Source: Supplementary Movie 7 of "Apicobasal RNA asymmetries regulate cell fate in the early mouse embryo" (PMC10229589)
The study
The authors image live mouse preimplantation embryos to ask where RNA and the protein-making machinery sit inside cells, and whether this relates to cell fate. In outer cells, apical means the side facing outward and basal the side facing the embryo's interior.

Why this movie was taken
To follow translation of one mRNA live with the SunTag system. A late 16-cell stage embryo, injected at the 1-cell stage with in vitro transcribed RNAs, carries the reporter SunTag-eIF2b-PP7 (translation initiation factor eIF2β). PCP-2xmCherry (magenta) binds the reporter mRNA; scFv-sfGFP (green) binds the SunTag peptides of the protein made from it. Green and magenta together are read as translation. No drug treatment is mentioned. Left: whole embryo, scale bar 15 µm; a white box marks a region. Right, appearing later: a close-up with Apical and Basal labels, arrowheads, scale bar 5 µm and a clock (apparently min:s.ms; last reading 02:05.687). Frame interval is not stated for this movie.

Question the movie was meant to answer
Where in the cell do the mRNA and protein signals occur together, and how do they behave over time?

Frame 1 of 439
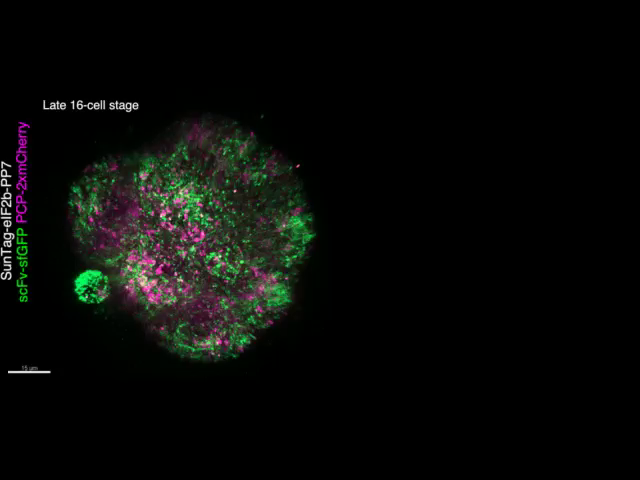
This late 16-cell mouse embryo is translating, or has recently translated, an injected message, and the reporter separates each mRNA from its product. By this stage polarised outer cells typically enclose a few inner cells, and differences between the two help bias cells toward trophectoderm or inner cell mass. RNA injected at the 1-cell stage has been shared out through four cleavages. PCP-2xmCherry binds the PP7 hairpins in the eIF2β reporter mRNA, while scFv-sfGFP binds SunTag peptides as they leave the ribosome, so an mRNA carrying several ribosomes should show both signals. The experiment asks whether such sites favour the apical or basal side of a cell, and how they move.

Here both signals are punctate throughout the blastomeres, with some overlapping spots, consistent with active translation sites. Many scFv puncta lack PCP and may be finished SunTag protein or clustered antibody; PCP-only puncta may be untranslated mRNA or clustered coat protein. PCP-rich clusters are unevenly distributed, perhaps from unequal inheritance or local mRNA gathering. Because cells overlap in this whole-embryo view, coincidence alone cannot prove translation. The small scFv-rich sphere beside the embryo is probably a polar body. Apical–basal bias cannot yet be judged.

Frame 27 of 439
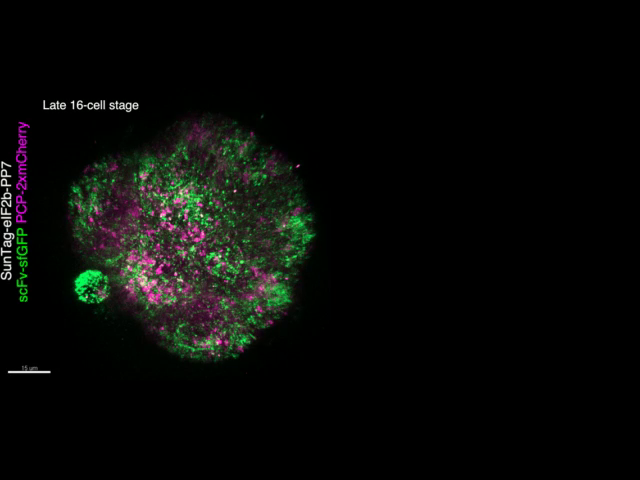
The embryo shows no resolvable change over this interval: the mRNA-rich PCP clusters, the scFv puncta and the few spots carrying both signals keep their places and relative brightness, and no blastomere divides or shifts. This does not show that the mRNAs are anchored. The elapsed time is unknown, and the opening view may simply be a held image, since even small cytoplasmic particles normally jiggle within seconds.

The unchanged pattern does show how uneven the cytoplasm is. Some blastomeres have smooth, diffuse PCP signal with few bright puncta, which probably reflects coat protein not bound to reporter mRNA, perhaps in the nucleus, or out-of-focus signal. Elsewhere, scFv puncta form a loose ring roughly 11–14 µm across, possibly cytoplasm surrounding a nucleus or the edge of a small cell. Neither can be confirmed without a nuclear or membrane marker.

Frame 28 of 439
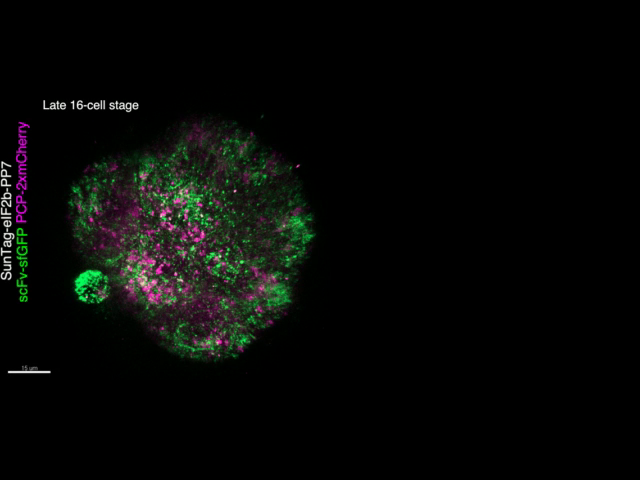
The embryo's mRNA and protein keep the same arrangement from one frame to the next: the PCP-rich mRNA clusters, the scFv puncta and the loose ring of scFv spots do not move. Both markers do dim together in this single step, by roughly 15–20% at mid-brightness across the whole embryo, and the faint background dims with them. Loss of mRNA or protein would not strike every blastomere and both labels at once, so this is a display change, not decay.

The few spots carrying both signals, including an isolated one in a sparsely labelled part of the embryo, also keep both. That persistence cannot yet count as evidence of sustained translation, because this may still be the same held image. The informative test will be motion: an mRNA and the nascent SunTag peptides on its ribosomes should travel together, whereas a chance overlap of free protein and mRNA should come apart.

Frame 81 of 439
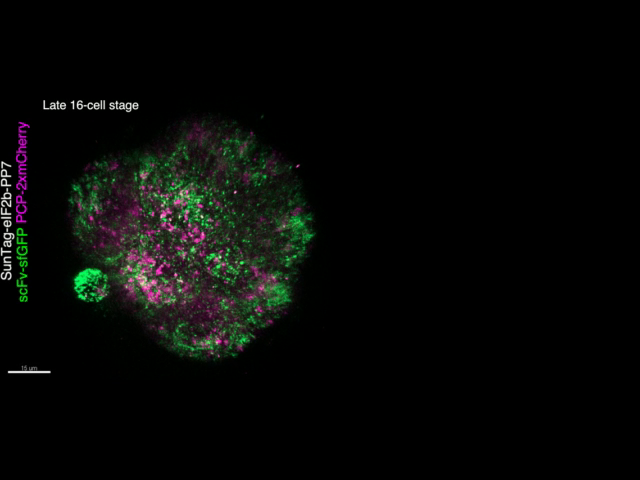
The embryo shows no resolvable biological change here. The polar body appears to drift about 2–3 µm and come back, while PCP-rich mRNA clusters and scFv puncta in the facing blastomeres shift slightly the opposite way and also return. Because structures move together by region and keep their arrangement, this is best explained as a rendered 3D volume being gently tilted, probably at a single time point, rather than polar body migration, cytoplasmic flow or mRNA transport. It supports the earlier suspicion of a held image.

The opposite shifts suggest that the polar body lies at a different depth from those blastomeres. The isolated spot carrying both signals stays double through the tilt, as expected if mRNA and SunTag protein lie close together. That is only weak support for translation, since so small a tilt could not separate molecules a few micrometres apart in depth. Co-movement of mRNA and nascent protein remains untested.

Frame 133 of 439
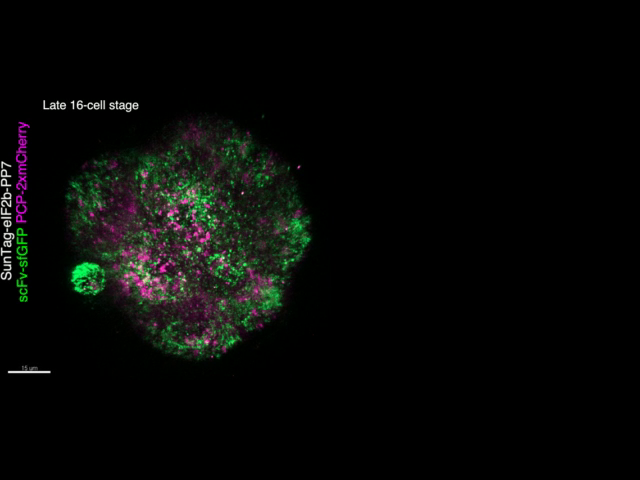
The embryo again shows no resolvable change in its mRNA or protein. The polar body drifts about 3 µm, the isolated spot carrying both signals moves about 4 µm in a different direction, and one embryo margin slides about 5 µm opposite to that spot while another margin stays still. All slow together and have begun to return. Motion that differs from region to region yet reverses in step fits further tilting of a held 3D view, not cytoplasmic flow or mRNA transport.

The wider tilt does little to settle the overlap question. In the blastomere region facing the polar body, scFv-rich and PCP-rich patches separate slightly at some angles, but most of their mixing persists throughout. Some of that overlap may still be protein and mRNA at different depths rather than translation, because a tilt of this size probably could not separate signals only a micrometre or two apart in depth. The isolated spot stays double throughout, which makes a shared site more plausible. Translation over time remains untested.

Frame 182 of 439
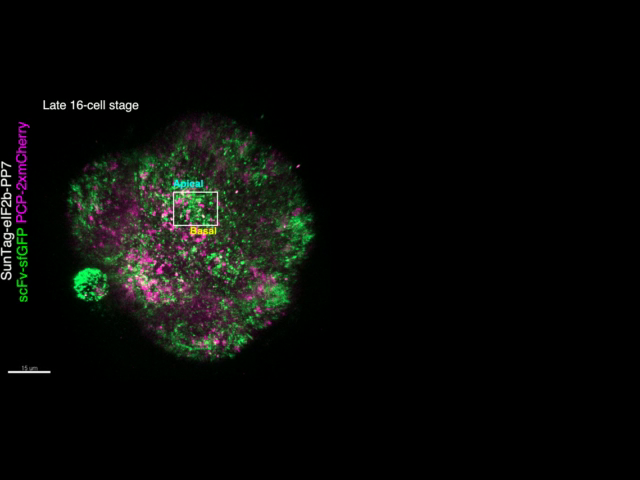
The embryo's mRNA and protein patterns remain unchanged. The polar body and the facing blastomeres finish their return drift and then stop together with their arrangement intact, as expected if the tilt of a held view has ended.

What is new is an apical–basal axis, assigned by the authors to a patch of about 15 by 12 µm, probably part of one outer blastomere. Its apical side points toward the nearer embryo margin and its basal side toward the interior. The patch mixes many scFv puncta with fewer PCP puncta, and a few spots carry both, making them candidate translation sites. A dense group of PCP clusters sits just beyond its basal edge, but without a membrane marker these could belong to a neighbouring cell or another depth. They therefore do not show basal mRNA enrichment, and apical–basal bias in translation remains open until single spots can be followed over time.

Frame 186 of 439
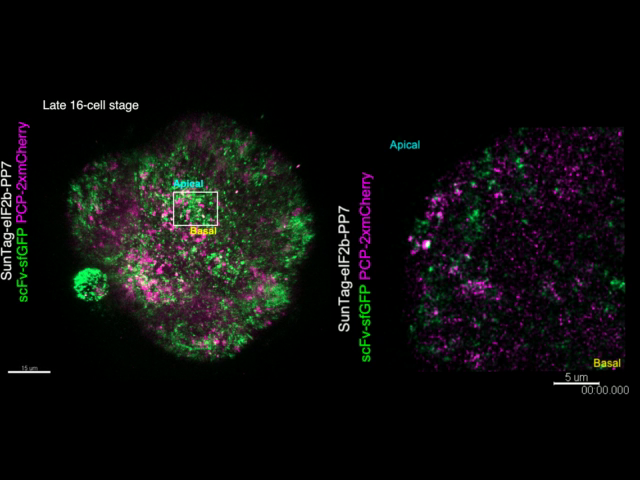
The outer blastomere now seems to have its best candidate translation site just inside its apical surface. The close-up opens at clock zero, so this is a starting arrangement, not a change. The brightest spot carrying both PCP and scFv lies about 2 µm from the curved outer edge, with smaller PCP clusters, some overlapping scFv, along the same margin. It is nearly 1 µm across, so it is probably several mRNAs or polysomes together; its PCP and scFv parts are offset by about 0.2 µm, perhaps because the channels were recorded at different moments.

Toward the basal side, PCP is mostly fine, dim speckle with sparse scFv, which could be untranslated mRNA, unbound coat protein or noise. One PCP-rich group several micrometres inside the edge shows that mRNA is not confined apically.

This field spans roughly 24 by 27 µm and has a free cell edge, so it covers more than the 15 by 12 µm patch marked in the whole embryo and may be a thin optical section.

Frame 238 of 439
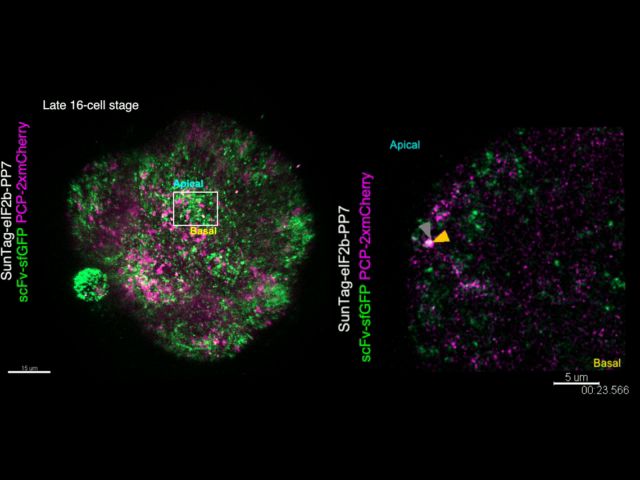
The candidate translation site stays just inside the apical surface through the first 24 s of real time, with mRNA and protein still together. The clock stays at zero until late in this interval, so all the change falls in that short stretch. The spot has moved only about 0.3–0.4 µm, assuming it is the same one. A freely diffusing mRNA would typically wander micrometres in that time, so the cluster is probably large, crowded or tethered, perhaps to cortical actin or membrane.

The authors mark PCP (mRNA) and scFv (protein) separately here. At first scFv sat on the basal side of PCP; now the two overlap more and PCP dominates. A fixed channel misalignment would not shrink, but rotation, movement between channel exposures or a focus shift could explain this. The weaker scFv cannot be read as reduced translation, because speckle elsewhere also fades. Nearby apical PCP clusters rearrange, while the deeper PCP group persists.

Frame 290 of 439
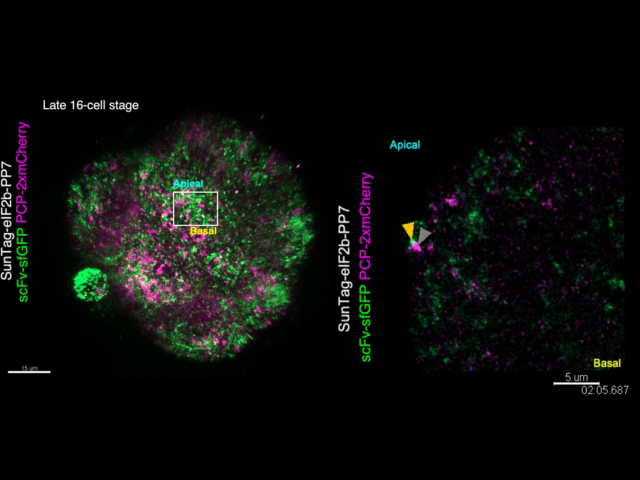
The outer blastomere keeps mRNA and protein signal together just inside its apical surface for two minutes, but the site is not a fixed particle. Until about 86 s a bright double-labelled spot mostly stays in place beside a second PCP spot, except near 63 s, when PCP opens into several lobes and scFv weakens and spreads; both are tight again 8 s later. By 94 s PCP forms two similar lobes and scFv is weaker. By 126 s the dominant PCP lobe lies 1–1.5 µm closer to the cell edge, with a distinct scFv spot about 0.6 µm away.

Several mRNAs or polysomes shifting within a shared, loosely confined cluster would explain this. The strongest lobe may have moved, or its neighbour may have become dominant; with roughly 8 s between timepoints I cannot tell. The scFv pattern elsewhere in the cell stays almost fixed, so drift of the cell or focus is probably not the main cause.

Staying together favours translation over chance overlap, though one site cannot prove it. At the 2–6 amino acids per second measured in cultured cells (PMC13090027), a ribosome probably needs minutes to finish this reporter, so new initiation is not required. PCP dims across the cell, probably by photobleaching, but between 39 and 47 s it brightens about 1.5-fold everywhere at once, while scFv rises only slightly. So uniform a step is more likely a change in illumination or display than new mRNA.

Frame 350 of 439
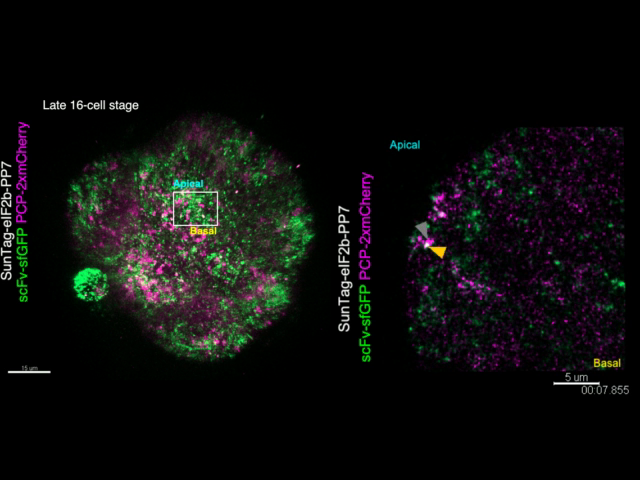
The embryo has not regained signal: the clock has returned to zero and the close-up is replaying, so the restored PCP and scFv brightness belongs to the start of the same two minutes.

The replay isolates the first step, about 8 s. In that time the apical site in the outer blastomere stays within a few tenths of a micrometre, yet its parts rearrange. scFv starts on the basal side of the main PCP spot, but by 7.9 s PCP extends to the other side of the brightest double-labelled point. A fixed offset between channels would not change direction, so real movement is likely: a tumbling polysome, or several mRNAs shuffling in one cluster. Motion between channel exposures could also contribute.

Neighbouring apical PCP clusters and the deeper PCP group roughly keep their places, so the cytoplasm is not flowing noticeably. Staying together while rearranging fits translation, but 8 s is too short to show new protein synthesis.

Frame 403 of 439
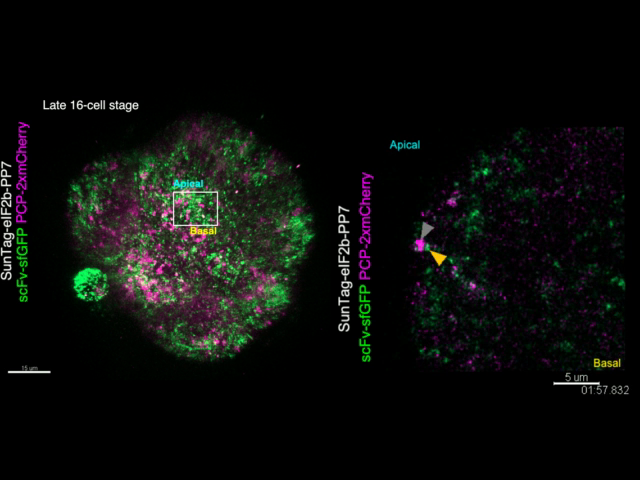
The outer blastomere's apical site alternates between compact and loose over these two minutes, rather than drifting apart steadily. This is the same recording replayed, so it adds intermediate steps, not an independent repeat. PCP and scFv coincide tightly at about 39 s, spread into several lobes by 63 s and are compact again by 71–79 s. PCP brightens across the whole cell at 47 s, which makes faint neighbouring lobes easier to see, but scFv spreads at 63 s too, so the loosening is real. By 94 s two PCP lobes sit side by side, with scFv mainly on the lobe nearer the cell edge. At 110 s the inner lobe is brighter and scFv lies on it. By 118 s PCP is concentrated in the edge-side lobe, and a separate scFv spot lies about 0.9 µm basal to it, where the inner lobe had been.

The site's total PCP signal does not fall in that last step, so the inner mRNA may have joined the edge-side lobe and left scFv behind. Several mRNAs or polysomes jostling within a confined cluster would explain this; small changes in focus could contribute. A translating mRNA's two ends usually lie only about 0.1–0.2 µm apart (PMC12898040), so the final gap probably separates two objects, either released protein or another polysome. It does not show that translation stopped.

A scFv-rich patch lacking strong PCP persists a few micrometres inside, probably accumulated SunTag protein or clustered antibody.

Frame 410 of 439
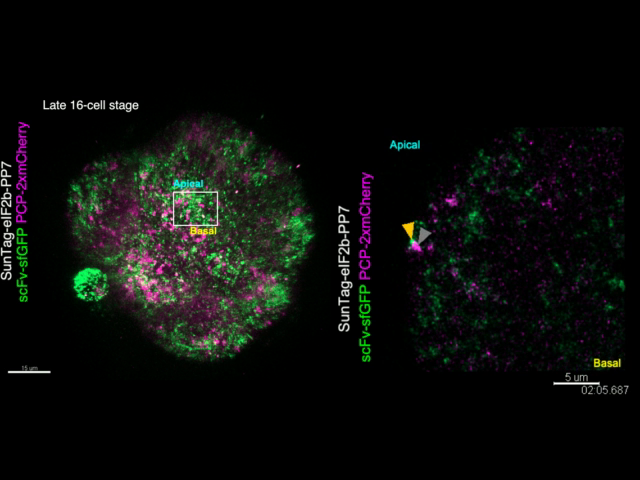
The outer blastomere's apical site regains close contact between mRNA and protein in the last 8 s step, with its geometry reversed. At 118 s the brighter scFv spot lay about 0.9 µm basal to the main PCP spot, with a fainter one on the edge side. By 126 s a bright scFv spot sits on the edge-facing side, about 0.6 µm away and partly overlapping, while a small PCP spot appears near where the basal scFv had been. PCP itself shifts only about 0.5 µm, and the neighbouring apical PCP cluster stays put, so the cell has not moved as a whole.

One scFv spot swinging about 1.7 µm around a single mRNA is unlikely, because even very long translating mRNAs measure only about 0.2 µm end to end (PMC12898040). More probably separate polysomes within the cluster exchanged places, moved into focus or changed in brightness; the faint edge-side scFv spot needed to shift less than 1 µm. If so, the basal scFv seen at 118 s has dispersed, moved or left focus, and protein release there is neither shown nor excluded. MRNA and protein close together again favours translation within a loosely confined apical cluster, but one site cannot establish an apical bias.

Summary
The reporter separates an mRNA from its product: PCP binds hairpins in the SunTag-eIF2β mRNA, and scFv binds SunTag peptides as they emerge from ribosomes, so a translating mRNA should carry both. In the late 16-cell embryo (frames 1–182), both signals are punctate and unevenly spread among blastomeres, with many scFv-only puncta. This view is probably one tilted time point, so it shows distribution but not dynamics.

The close-up supplies 126 s of real time, replayed from frame 320. At 0 s, the outer blastomere's brightest double-labelled site lies about 2 µm inside its apical edge. It is compact at about 39 s, loosens by 63 s and is tight again by 71–79 s. PCP forms two lobes by 94 s; scFv lies about 0.9 µm basal to PCP at 118 s, then scFv partly overlaps it on the edge side at 126 s. Several mRNAs or polysomes jostling within a confined cluster would explain this. PCP dims across the cell, probably through photobleaching, but jumps about 1.5-fold everywhere between 39 and 47 s, probably from illumination or display, so its brightness cannot be compared across that step.

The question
The movie answers this partly. mRNA and protein signals occur together most clearly just inside the apical surface of one outer blastomere (frame 186). They remain within about 1 µm of each other for two minutes while their overlap and arrangement change (frames 238–290; replayed in 350–410). This favours translation at a loosely confined site over chance overlap.

It does not prove translation, because no inhibitor releases the nascent peptides and clustered antibody or coat protein remains possible. The widest gaps exceed the 0.1–0.2 µm between the ends of translating mRNAs (PMC12898040), so at those moments PCP and scFv probably mark different objects. Nor does the movie establish apical enrichment: the authors mark one site, and a deeper PCP group with some scFv persists. The whole-embryo overlap (frames 1–182) is ambiguous in depth.

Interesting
First, the apical site is confined but internally mobile (frames 186–290). Tethering to cortical actin or an organelle, or crowding, could hold several polysomes together; the same study's other movies describe lysosomes carrying RNA foci. I am fairly sure of the confinement, unsure of its cause. Faster simultaneous two-channel 3D imaging, actin disruption, a lysosome marker and puromycin would test this; puromycin should release scFv from PCP.

Second, the probable polar body is packed with scFv puncta but shows little PCP (frames 1 and 81). Reporter material may have entered through a persisting cytoplasmic bridge, or scFv may aggregate there while mRNA decays. The contrast is clear; its cause and the body's identity are guesses. A membrane marker, scFv without reporter and single-molecule FISH would separate these.

Third, PCP-rich and scFv-rich regions differ across the embryo (frame 1). Blastomeres could inherit injected RNA unequally or differ in translation or mRNA decay. Confidence is low because cells overlap in depth. Segmenting cells, co-injecting an inert tracer and following lineages would test it.

